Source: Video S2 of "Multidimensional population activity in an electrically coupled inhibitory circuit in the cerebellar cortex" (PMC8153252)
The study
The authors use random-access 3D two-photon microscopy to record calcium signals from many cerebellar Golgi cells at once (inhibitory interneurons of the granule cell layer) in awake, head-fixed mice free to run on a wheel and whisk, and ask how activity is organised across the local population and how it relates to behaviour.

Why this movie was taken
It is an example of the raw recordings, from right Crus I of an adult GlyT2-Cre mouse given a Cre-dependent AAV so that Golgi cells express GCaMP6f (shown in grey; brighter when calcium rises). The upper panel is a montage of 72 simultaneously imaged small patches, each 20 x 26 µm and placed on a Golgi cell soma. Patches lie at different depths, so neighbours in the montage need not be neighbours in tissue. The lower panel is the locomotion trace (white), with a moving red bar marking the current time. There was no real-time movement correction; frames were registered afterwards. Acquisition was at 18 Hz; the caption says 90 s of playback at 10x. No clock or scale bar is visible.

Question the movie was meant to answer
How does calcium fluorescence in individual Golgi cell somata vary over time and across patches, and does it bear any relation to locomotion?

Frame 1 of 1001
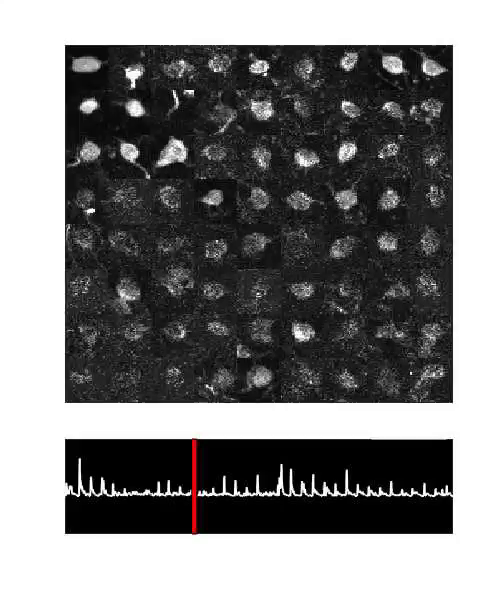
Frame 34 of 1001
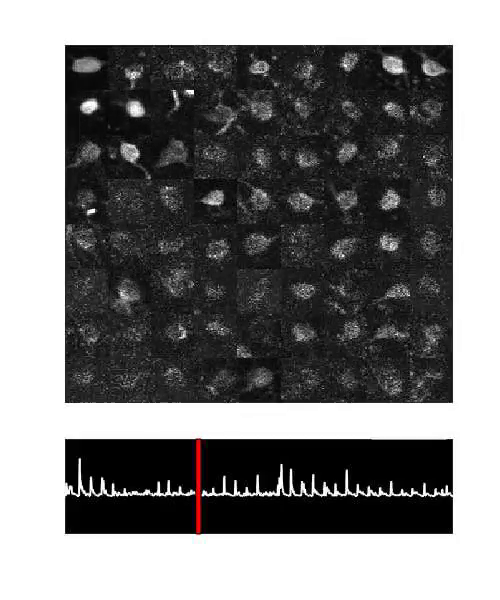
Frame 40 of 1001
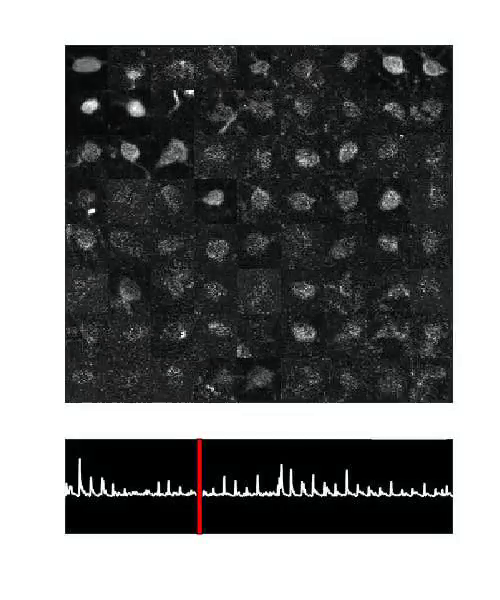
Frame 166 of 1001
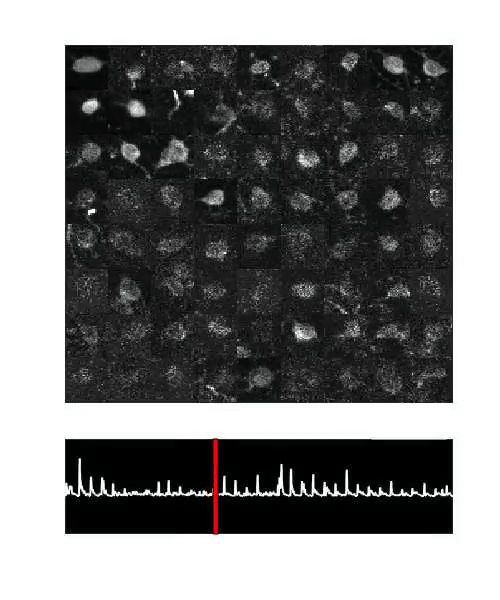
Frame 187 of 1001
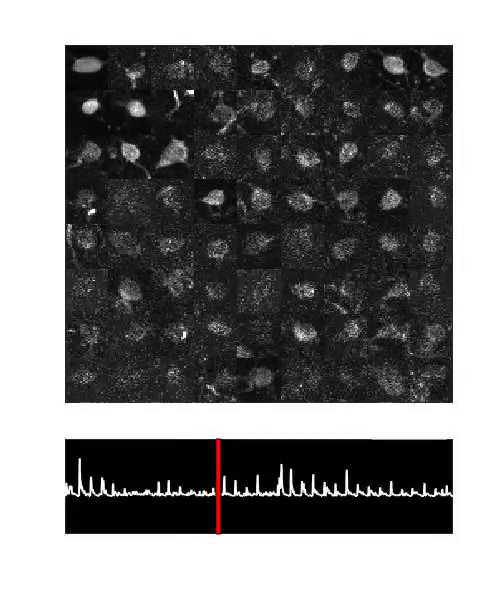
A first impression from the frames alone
The clip seems to be the middle third of the session at about 0.3 s per frame, so decays are slower than GCaMP6f clearance. Seen: the cursor starts about one third and ends about two thirds along the trace, so 1001 frames cover one third and the full trace would hold about 3000. Inference: if the captioned 90 s at 10x spans the whole trace (900 s), each frame is about 0.3 s, not 1/18 s, and the 86-frame cycle is about 26 s. The triangular soma's 11 to 14 frame decay would then last about 3 to 4 s, its plateau from 501 to 525 about 7 s, and the 6-frame lag of the slow cells about 2 s. GCaMP6f usually decays in well under a second to about a second, so these time courses would mainly report firing that tapers over seconds. This weakens the notes' reading of clearance-limited decay.

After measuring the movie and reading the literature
Movie clock is about three times faster
The movie does show the middle third of its running trace, but matching that trace to the paper's own figure gives about 0.12 seconds per frame, not 0.3, so the calcium decays last about one to two seconds and say little by themselves about slowly tapering firing.

First, what is missing: no raw timestamps, no 18 Hz traces, no spikes. The clock below is read from the paper's figures, and why calcium falls slowly is untested.

The question is how long a Golgi cell's calcium takes to fall, which needs a clock the movie does not show. The first reader's geometry is right: the cursor moves steadily from one third to two thirds of the running trace, so 1001 frames cover 34% of it and the whole trace is worth about 2985 frames. The reader then took the trace as 900 s. That step fails.

The same session is plotted in Fig 1D. Fourteen running bouts, chosen from 34 and read by eye, line up with the figure to about one pixel, and its 40 s bar gives 0.117-0.121 s per frame and 350-360 s for the trace. Fig S3B agrees on a 10 s cycle; the lower Fig 1D bar gives 12 s, or 0.14 s per frame. None of the three allows 0.3 s. Bout heights match less well than bout times.

The images point the same way. Abrupt drops shared by most patches recur on an 86-frame comb, the period of the running bouts; 7 of 12 comb positions show one, 5 do not. Methods describes 10-20 s trials, so 86 frames is probably one trial, although Methods also calls the trials continuous, and two cruder periodicity tests gave other periods.

Decays shrink accordingly. Fitted medians of 8-15 frames, from 227 of 576 cell-events, become about 0.9-1.8 s; the triangular soma's half-decay is 8-14 frames in 7 of 8 events, about 0.9-1.7 s. Its plateau is partly clipping: 41-49% of pixels near maximum.

Does this argue for tapering firing? Not by itself. GCaMP6f half-decay after a short burst in slices is about 0.28 s by my reading of an abstract, but 9.4 s in a heavily loaded cell line, so clearance depends on the load. Some fits here are 0.3-0.6 s, yet Video S3 decays are no faster. The paper already warns of slow kinetics and finds the slow common mode weaker, but present, in inferred events.

One caution: at the displayed cursor, population calcium and running correlate at only 0.12-0.19, ordinary among shifted alignments, while Video S3 peaks at zero shift with 0.76. With so few bouts I cannot say whether the cursor is offset, and if it is, the clock applies to the running trace with less certainty for the images.

What remains is a corrected clock recoverable from the paper's own figure, and no new biology.

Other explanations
1. 0.3 s/frame (900 s trace). For: a literal reading of the caption. Against: 3 of 3 scale bars, and a 25.9 s cycle beyond the 10-20 s trials. About 2%.
2. 0.056 s/frame (each frame one 18 Hz scan). For: caption rate. Against: a 4.8 s cycle and 166 s trace, contradicted by the same bars. About 5%, mainly if images and plotted locomotion use different clocks.
3. Images and cursor misaligned. For: nominal r = 0.12-0.19 (best 0.25 within 4 px), 62nd percentile of shifts; best shift +21 px, r = 0.53; the same test on S3 peaks at zero with r = 0.76. Against: r = 0.44 at nominal after frame 731, few brief bouts, calcium also follows whisking. Cannot tell. The 86-frame period in both images and locomotion favours a common rate, not a common offset.
4. Clearance-limited decay alone. For: slow sensor, strong bursts, slow S3 decays. Against: medians differ two-fold between events. About 50%.
5. Splices and clipping read as biology. Seen: drops within one kept-frame step in 70-71 of 72 patches at 213, 559 and 645; clipping in the triangular soma. That the drops are trial joins is inferred.

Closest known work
Nearest: PMC8153252 itself (opened). Same session; plots the traces in seconds, states that GCaMP6f is slow, and finds the network-wide slow mode weaker and faster but still present after event inference. What is left as new: only the conversion of movie frames to seconds, which is bookkeeping.
PMC8060029 (opened, passages): GCaMP6f decay with recorded spikes, cortical pyramidal cells, 1-5 spikes; values are in a figure I did not see.
PMC5138832 (opened, passages): for five spikes at 100 Hz the fast variant's half-decay is 40 ms, 7-fold faster than a comparison that I take to be GCaMP6f, so about 0.28 s (sentence cut off); hippocampal dendrites in slices, not Golgi somata. The same paper reports 9.4 s for GCaMP6f after ATP in HEK cells, so decay depends strongly on the calcium load.
PMC6462485 (opened, passage): cortical interneurons, GCaMP6f with cell-attached recording; rapid rise, 'slow decay', firing follows the positive derivative.

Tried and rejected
0.3 and 0.056 s/frame rejected by figure bars and trial length. A simple phase test on image differences did not find 86 frames (best about 112, broad), and the autocorrelation of the population mean peaks at 96 frames; only the step-drop comb and the locomotion peaks give 86. Free stretch and offset fit of images to locomotion: best stretch 0.76, r = 0.60, other optima near 0.55, not trusted. Placing the clip's calcium events elsewhere in Fig 1D by eye: suggestive, not claimed. Frame 731 brings more noise and lower brightness, cause unknown. Duplicate frames not testable: only every second frame was kept.

